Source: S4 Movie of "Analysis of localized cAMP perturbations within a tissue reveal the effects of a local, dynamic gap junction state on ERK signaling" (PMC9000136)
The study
The authors use light to raise cAMP in all cells or in a few chosen cells of a cultured MDCK (dog kidney) epithelial monolayer, and follow ERK signalling in single cells to separate regulation inside cells from cell-cell communication.

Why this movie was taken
It is the most minimal local perturbation, a single "emitter" surrounded by "receivers". Emitters carry bPAC, a blue-light-activated adenylyl cyclase that makes cAMP; receivers lack it. Both express ERK-KTR-YFP (greyscale), a reporter that is more cytoplasmic when ERK activity is high and more nuclear when it is low; its expression level differs between cells. Numbers mark tracked nuclei: white for emitters, yellow for receivers. The single emitter is 28; a separate small emitter group lies at lower right. No drug is mentioned. Widefield, 40x; no scale bar. The plot below shows the blue-light input in minutes: two equal maximum-amplitude pulses, about 40-80 and 120-160 min, over about 200 min (200 frames).

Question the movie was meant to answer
How does the ERK reporter behave over time in a single emitter and in its neighbouring receivers during and after each light pulse?

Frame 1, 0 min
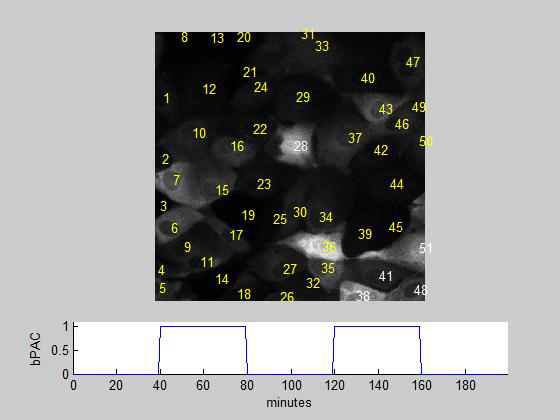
This is a confluent sheet of MDCK kidney epithelial cells, in which each cell's Ras-Raf-MEK-ERK cascade responds both to its own second messengers and to its neighbours. When ERK is active, it phosphorylates the KTR reporter, driving it out of the nucleus; when ERK falls quiet, the reporter returns. The nucleus-to-cytoplasm ratio is therefore the readout, while overall brightness mostly reflects expression, so bright 28 and 36 are not necessarily more active than their dim neighbours.

Blue light will make bPAC produce cAMP in emitter 28, but not directly in the receivers around it, such as 22, 23, 29 and 37. In other cells, cAMP acting through PKA or Epac can either inhibit or activate ERK, depending on the Raf isoforms present. Any receiver response would need a relay, perhaps cAMP through gap junctions, shed EGFR ligands or mechanical pull.

The light is still off, so this is the baseline. ERK activity already looks uneven: 43 and 47 have nuclei darker than their cytoplasm, suggesting some activity, whereas 16 shows little nuclear exclusion. Emitter 28 is nearly uniform, with no clearly dark nucleus, which suggests low to intermediate activity, though its label covers part of the nucleus. Many receivers are too dim to judge.

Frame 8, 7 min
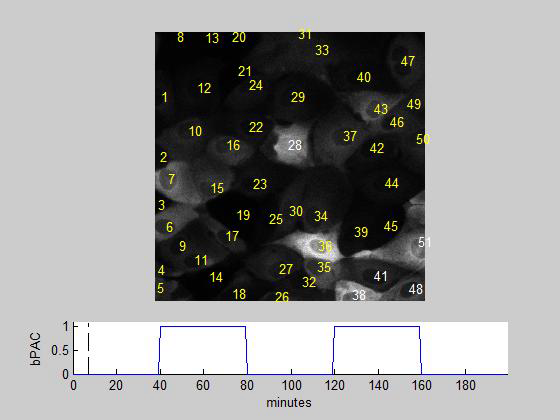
ERK activity rises across most of the sheet before any light pulse. By about 4 min, the KTR has thinned in the nuclei of receivers 36, 37 and 43, leaving clearer dark ovals that persist to 7 min, and nuclei 38, 41 and 48 in the separate emitter group also stand out more. Minutes are enough for ERK to phosphorylate the reporter and for nuclear export to shift it, without new protein synthesis.

The nucleus-to-cytoplasm ratio falls in nearly every measurable receiver over these 7 min, by about 0.1 on average, and in emitters too, so bPAC is an unlikely cause. Such a common, in-step change fits a shared response, perhaps to the handling or illumination at the start of imaging, better than independent spontaneous ERK pulses, which are known in other epithelial sheets. A slight focus change could sharpen nuclear outlines and add to it.

Emitter 28 moves the same way but remains reporter-rich at its centre, with no dark nucleus yet, so its ERK is still low. The baseline is therefore moving, and any response at 40 min must be judged against that drift.

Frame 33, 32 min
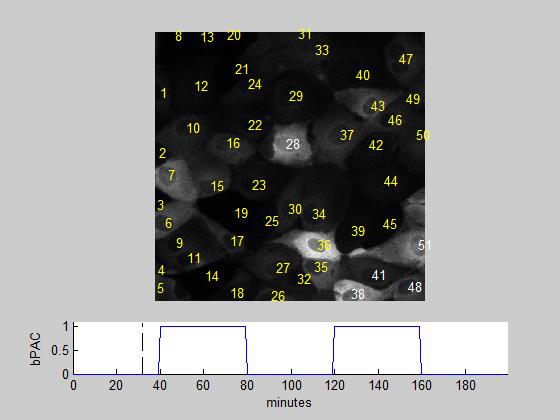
Emitter 28 joins the baseline rise in ERK activity later than most cells, still before any programmed light. Its reporter was almost uniform at 7 min, but a darker nuclear oval emerges from about 15-20 min and persists to 32 min, so some KTR has probably been phosphorylated and exported. The contrast is weaker than in receiver 36, suggesting intermediate activity. The cell also loses its ragged edge on the side facing 22 and becomes a smoother block, so a change in cell thickness could account for part of the clearer nucleus.

Most receivers complete their rise by about 15-20 min and then level off or slip back slightly, so 28 is probably a slow member of the same shared rise, though an independent fluctuation is possible. Weak bPAC activation by the YFP excitation light is also possible, but this movie cannot test it.

Receivers 36 and 43 keep their nuclei dark, while the nuclear outline in 7 fades, hinting at lower activity there. No ring of change surrounds 28, so there is no sign of relayed signalling. At 40 min, 28 will start from partial exclusion, leaving room for ERK to move either way.

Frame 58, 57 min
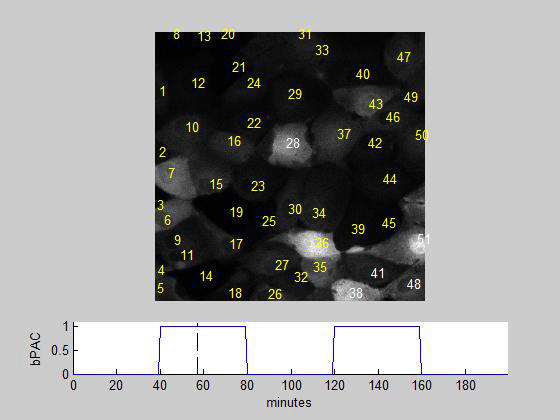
Blue light switches ERK off quickly in the emitters. Emitter 28 still has a faint dark nucleus at 40 min but is nearly uniform by 44 min. Nucleus 38 fills over the same few minutes, and 51 becomes brighter than its cytoplasm by about 45-50 min. Nucleus 41 also fills by about 44 min, then slips part of the way back by 57; 48 barely changes. The likely route is bPAC-made cAMP acting through PKA to restrain Raf, so that phosphatases win and the KTR re-enters the nucleus; forskolin, which also raises cAMP, lowers phosphorylated ERK and Raf-1 in MDCK cells over 24 h (PMC10772552).

Receivers fall too. Nuclei 16, 29 and 37, around 28, fade by about 44 min, as fast as the emitters. Receivers 43 and 34 follow some 4-5 min later, and 36, beside the emitter group, crosses from dark to uniform nucleus at about 50 min and brightens further by 57. Gap-junction coupling is known in MDCK sheets (PMC8198183), so relayed cAMP could explain this order, but a relay to the first responders must be fast, and a direct light effect remains possible without a bPAC-free control.

Weak bPAC activation now looks an unlikely cause of the earlier rise in 28, since stimulation drives its reporter the opposite way.

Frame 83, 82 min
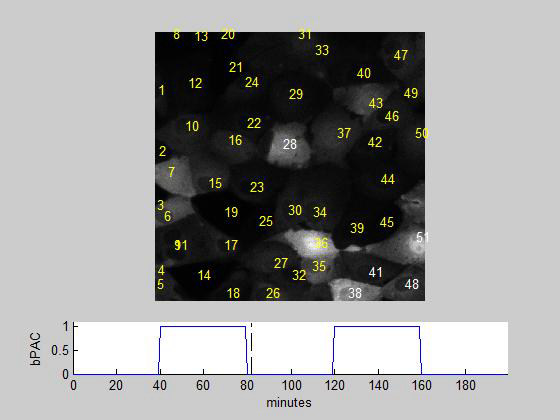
The first pulse holds ERK low in emitter 28 to its end: the KTR stays almost uniform, with no dark nucleus returning. With light on, bPAC probably keeps making cAMP as fast as phosphodiesterases destroy it. Emitter 51 also keeps a reporter-rich nucleus. Escape is slight in 38 and clearer in 41, whose early nuclear filling has partly reversed while the light is still on.

Receiver 36 goes further than at 57 min. Its nucleus slowly becomes brighter than its cytoplasm, its ratio climbing from about 1.3 to 1.6, so its ERK is probably still falling. This slow deepening beside the emitter group is compatible with relayed cAMP, but does not establish it. Next to 28, receivers 29 and 37 also stay reporter-rich. Quieting is not universal, since receiver 15 and the cell around 9 and 11 keep dark nuclei. Labels 9 and 11 merge by about 68 min, a tracking fault, so they no longer report separate nuclei.

By 82 min, just after light-off, emitter 38's nucleus looks darker. This may be early ERK recovery, since bPAC shuts off within seconds to a minute and cAMP then clears, but it needs confirming. Emitter 28 shows no clear rebound yet.

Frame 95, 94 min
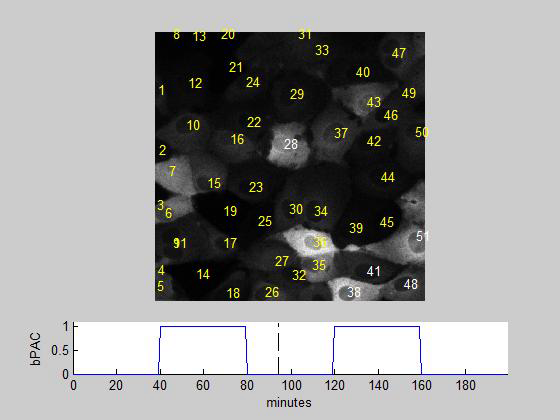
Removing the light releases ERK in the emitters within minutes, confirming the early recovery suspected in 38, whose nucleus is now plainly dark. Emitter 51 switches from a reporter-rich to a reporter-poor nucleus by about 88 min, and 28 regains a faint dark oval at about the same time. With bPAC off, phosphodiesterases probably clear cAMP, PKA's brake on Raf lifts, and ERK again drives KTR export. Most of the shift is complete by 88 min; then it largely holds to 94.

Receivers rebound almost in step: 36 reverses from a bright to a dark nucleus between about 84 and 88 min, while 37 and 43 regain dark nuclei by 88-90. A focus change could sharpen outlines but would hardly invert 36 and 51. Falling and rising with the light makes spontaneous decline less likely in these receivers. Relayed cAMP fits, but a direct light effect remains possible, particularly as the recovery shows no clear spread outward from 28. Receiver 7 stays nearly uniform, so the rebound is not universal.

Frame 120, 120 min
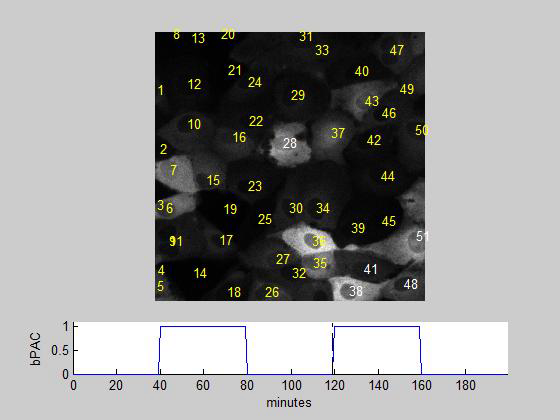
ERK stays active through most of the dark interval in the emitters, so the rebound is a sustained return rather than a brief overshoot. Nuclei 38, 41 and 51 remain dark up to 120 min, as does receiver 36, consistent with cAMP staying low enough for the Raf-MEK-ERK route to run unrestrained. Emitter 28 also keeps its recovery: its dark oval is faint, because its contrast was always weak, but it is still there at 119-120 min. Its edge becomes ragged and notched on the sides facing 22 and 37, suggesting a change in spreading, thickness or vacuoles.

Around 28, receivers 22, 29 and 34 likewise keep dark nuclei. Receiver 37 breaks away: between about 100 and 104 min its dark nucleus abruptly turns brighter than its cytoplasm and stays so, meaning its ERK has fallen again with the light off. bPAC is not needed to explain that, and a spontaneous ERK change is probably enough. The drop shows that a single receiver can switch within minutes on its own, which weakens the case that 37's fall during the first pulse was relayed from 28.

Receiver 43, farther out, still shows nuclear exclusion, while 7 slowly begins to lose its nuclear reporter. The second pulse therefore starts with 28, 36, 38 and 51 all able to show a fall; only 37 is already low.

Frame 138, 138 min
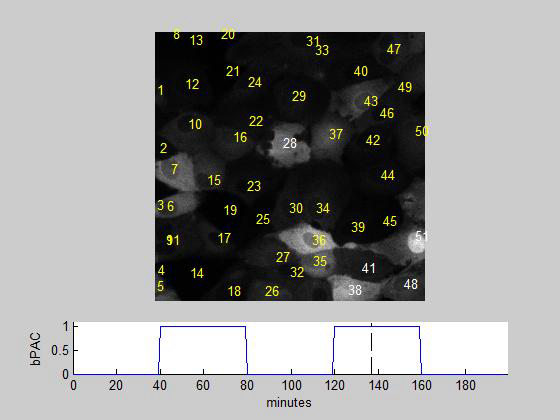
The second pulse shuts ERK off again in the emitters, so bPAC and the pathway below it can be restarted after 40 min of dark. Nuclei 38 and 51, both reporter-poor at 120 min, lose most of their contrast by about 126 min; 38 is then nearly uniform and 51's nucleus outshines its cytoplasm. Emitter 28 repeats its first response: its faint dark oval at 120 min is gone by about 126. Nucleus 41 fills and then starts to clear again by 138 min, and 48 shows a weaker fading. The KTR is probably moving in from the cytoplasm as renewed cAMP and PKA restrain Raf and phosphatases dephosphorylate it.

Receivers answer too, at much the same speed but more weakly. Next to 28, nuclei 22 and 29 lose their dark ovals within about 5 min, and 34 softens. Cell 36, touching the emitter group, softens from a ratio of about 0.64 to 0.9 by 130 min without losing its dark nucleus, far less than in the first pulse; its neighbour 35 fades likewise. The change is larger in receivers near an emitter than in distant ones such as 10, 40 and 46, which favours relayed cAMP over a general light effect, although dim cells and a focus shift limit this comparison. Receiver 37 started low and cannot test the pulse.

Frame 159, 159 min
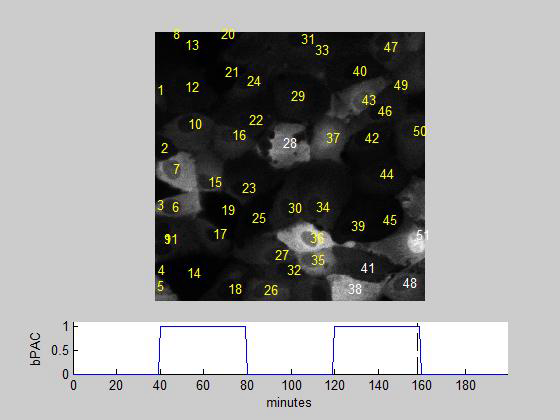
The second pulse keeps ERK low to its end in emitters 51 and 38: 51 keeps a reporter-rich nucleus and 38 stays nearly uniform. Emitter 28 shows no clearly dark nucleus either, but its nuclear signal slips back part of the way, from a ratio near 1.6 to about 1.4, and 41 goes much further, almost to its dark-interval level. Continued cAMP synthesis probably maintains PKA's brake on Raf, while in these two cells the ERK route partly adapts, perhaps through PKA-activated phosphodiesterases or loss of feedback onto Raf.

Receiver 36, beside the emitters, behaves like 41 on a smaller scale: its softened nucleus regains full contrast by about 155 min, with the light still on. Receivers 22 and 29, next to 28, remain filled to the end, so neighbours differ in whether they escape. Any relay that reaches 36 is weaker or better opposed than in the first pulse.

Cell 7, far from 28, goes its own way: its nucleus, already emerging by 130 min, keeps darkening through the light, as part of a slow ERK rise that began before this pulse. Its neighbour 6 keeps a dark nucleus throughout. Next to 28, cell 37's centre remains brighter than its cytoplasm, but because that fall preceded this pulse, it cannot be credited to 28; prolongation by relayed cAMP remains possible.

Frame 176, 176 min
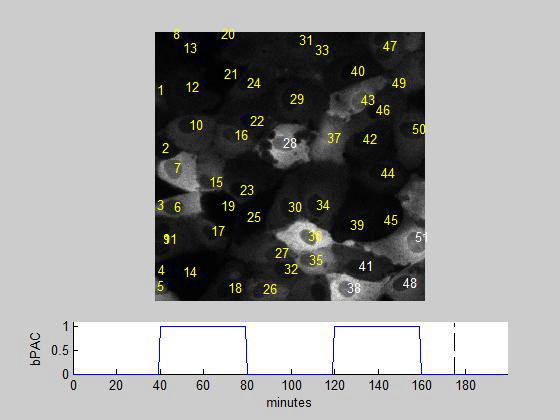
Turning the light off again releases ERK in the emitters within minutes, so the brake on ERK is reversible and repeatable. KTR leaves nucleus 38 first, producing a dark oval by about 165 min. Emitter 51 still has a reporter-rich nucleus at 162 min, loses that contrast over the next few minutes and is clearly reporter-poor by about 168-170. Emitter 28 regains a dark oval by about 165-167 min, and this time its nucleus empties further than after the first pulse, giving its strongest exclusion so far. Most of the shift then holds to 176, probably because phosphodiesterases have cleared cAMP and PKA no longer restrains Raf. The deeper rebound in 28 may be a true overshoot of ERK, though the cell's changing shape could add contrast.

Neighbours of 28 recover on the same schedule: 22 and 29 regain dark nuclei by about 165-167 min, and 34 becomes plainly dark. Beside the emitter group, 35 also clears. Falling and rising twice with the light makes chance fluctuation an unlikely explanation for these receivers, and relayed cAMP remains a good candidate.

Receiver 37 is the exception: its centre stays brighter than its cytoplasm and fades only slowly, with no step at light-off and no dark nucleus. Receivers 36 and 7 simply keep their dark nuclei. A sharper focus may help the outlines of dim cells, so direct light effects are still not excluded.

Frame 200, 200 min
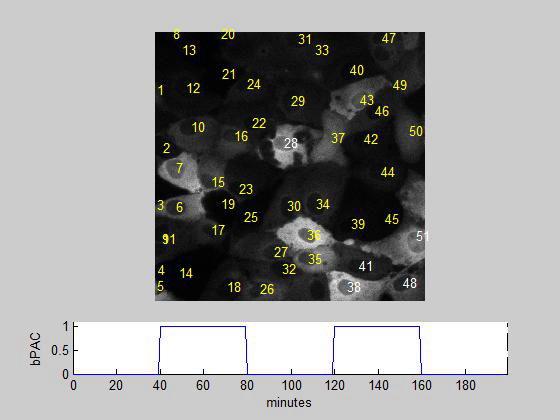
With the light off, the emitters keep ERK active to the end, so the second recovery, like the first, is sustained. Nuclei 38, 41 and 51 stay reporter-poor, as expected if cAMP has cleared and Raf is free of PKA's brake. Emitter 28 also holds its dark oval through 200 min, with more exclusion than it showed after the first pulse. Its body becomes more deeply notched on the side facing 37 from about 184-188 min, probably from local retraction or vacuoles, so shape may add to its nuclear contrast.

Most receivers hold their recovery as well: 22, 29 and 34 near 28, and 36 by the emitter group, keep dark nuclei, and 35's darkens a little more. Cell 37, right beside 28, moves late and slowly instead. Its bright centre fades to near-uniform by about 194 min without a dark nucleus, so it is regaining some ERK activity on its own schedule.

Overall, ERK inhibition follows the light in emitter 28 and the other emitters through both pulses. Several receivers, including neighbours of 28, follow too, more weakly the second time, which is what a short-range relay would give. Without a bPAC-free control, the movie cannot separate that from a direct light effect, and cells such as 37 and 7 show that spontaneous ERK changes run on top.

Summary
In this MDCK sheet, each cell's Ras-Raf-MEK-ERK cascade sets where the KTR sits: active ERK drives it out of the nucleus, and phosphatases let it return. Before light, ERK activity rose across most of the sheet within about 15 min, with emitter 28 following more slowly, which suggests a shared response to the start of imaging.

From 40 min, blue light switched ERK off within minutes in emitters 28, 38, 41 and 51. It stayed low to 80 min, except for partial escape in 41. bPAC-made cAMP, probably acting through PKA on Raf, is the likely brake. Receivers 16, 29 and 37 fell about as fast; 34, 43 and 36 lagged.

After light-off, emitters and several receivers regained reporter-poor nuclei by 88-94 min and mostly kept them to 120 min, though 37 dropped again at 100-104 min. The second pulse quieted 28, 38, 41 and 51 again by about 126 min, and 28 and 41 partly escaped before it ended. Receivers 22, 29 and 34 near 28, and 35 and 36 near the emitter group, also fell, mostly less than before. Emitters recovered by about 165-170 min and remained active to 200 min.

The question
Emitter 28 responds to both pulses. Its faint dark nucleus is lost within about 4-6 min of each light-on (by 44 and 126 min) and returns within about 5-8 min of each light-off, more deeply the second time. In the second pulse its nuclear signal also slips back partly under constant light.

Its neighbouring receivers are mixed. Cells 22, 29 and 34 track the light twice; 37 dips and rebounds with the first pulse, then falls at 100-104 min in the dark and never regains a dark nucleus. Across the receivers that could be measured, the second-pulse response is larger near an emitter (median ratio change about 0.11) than farther away (about 0.03). That supports short-range relay, perhaps cAMP through gap junctions, but does not prove it: other emitters lie in the field, many cells are dim, and there is no bPAC-free control for direct light or focus effects.

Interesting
Cells differ in whether they escape constant light. Emitters 38 and 51 stay quiet to the end of each pulse, while 41, and 28 in the second pulse, partly recover with the light on. The difference could reflect bPAC dose, phosphodiesterase activity or Raf isoforms. I am moderately sure; measure bPAC level and a cAMP sensor in the same cells, then inhibit phosphodiesterases.

Receiver 36, touching the emitter group, reverses to a reporter-rich nucleus during the first pulse, but in the second only softens (ratio about 0.64 to 0.9) and recovers before light-off. A relay that desensitised, or a gap junction that partly closed, would fit. The observation is firm; the cause is unknown. Repeat pulses with varied spacing, with and without gap-junction or EGFR blockers, alongside bPAC-free sheets.

Emitter 28 becomes deeply notched, beginning in the first dark interval and most obviously late (159-200 min). Repeated cAMP could alter its adhesion, contractility or vacuoles, but its edge was ragged at 0 min and it is one cell, so the link to light is a guess. Image membrane and actin markers in many lone emitters, lit and unlit.

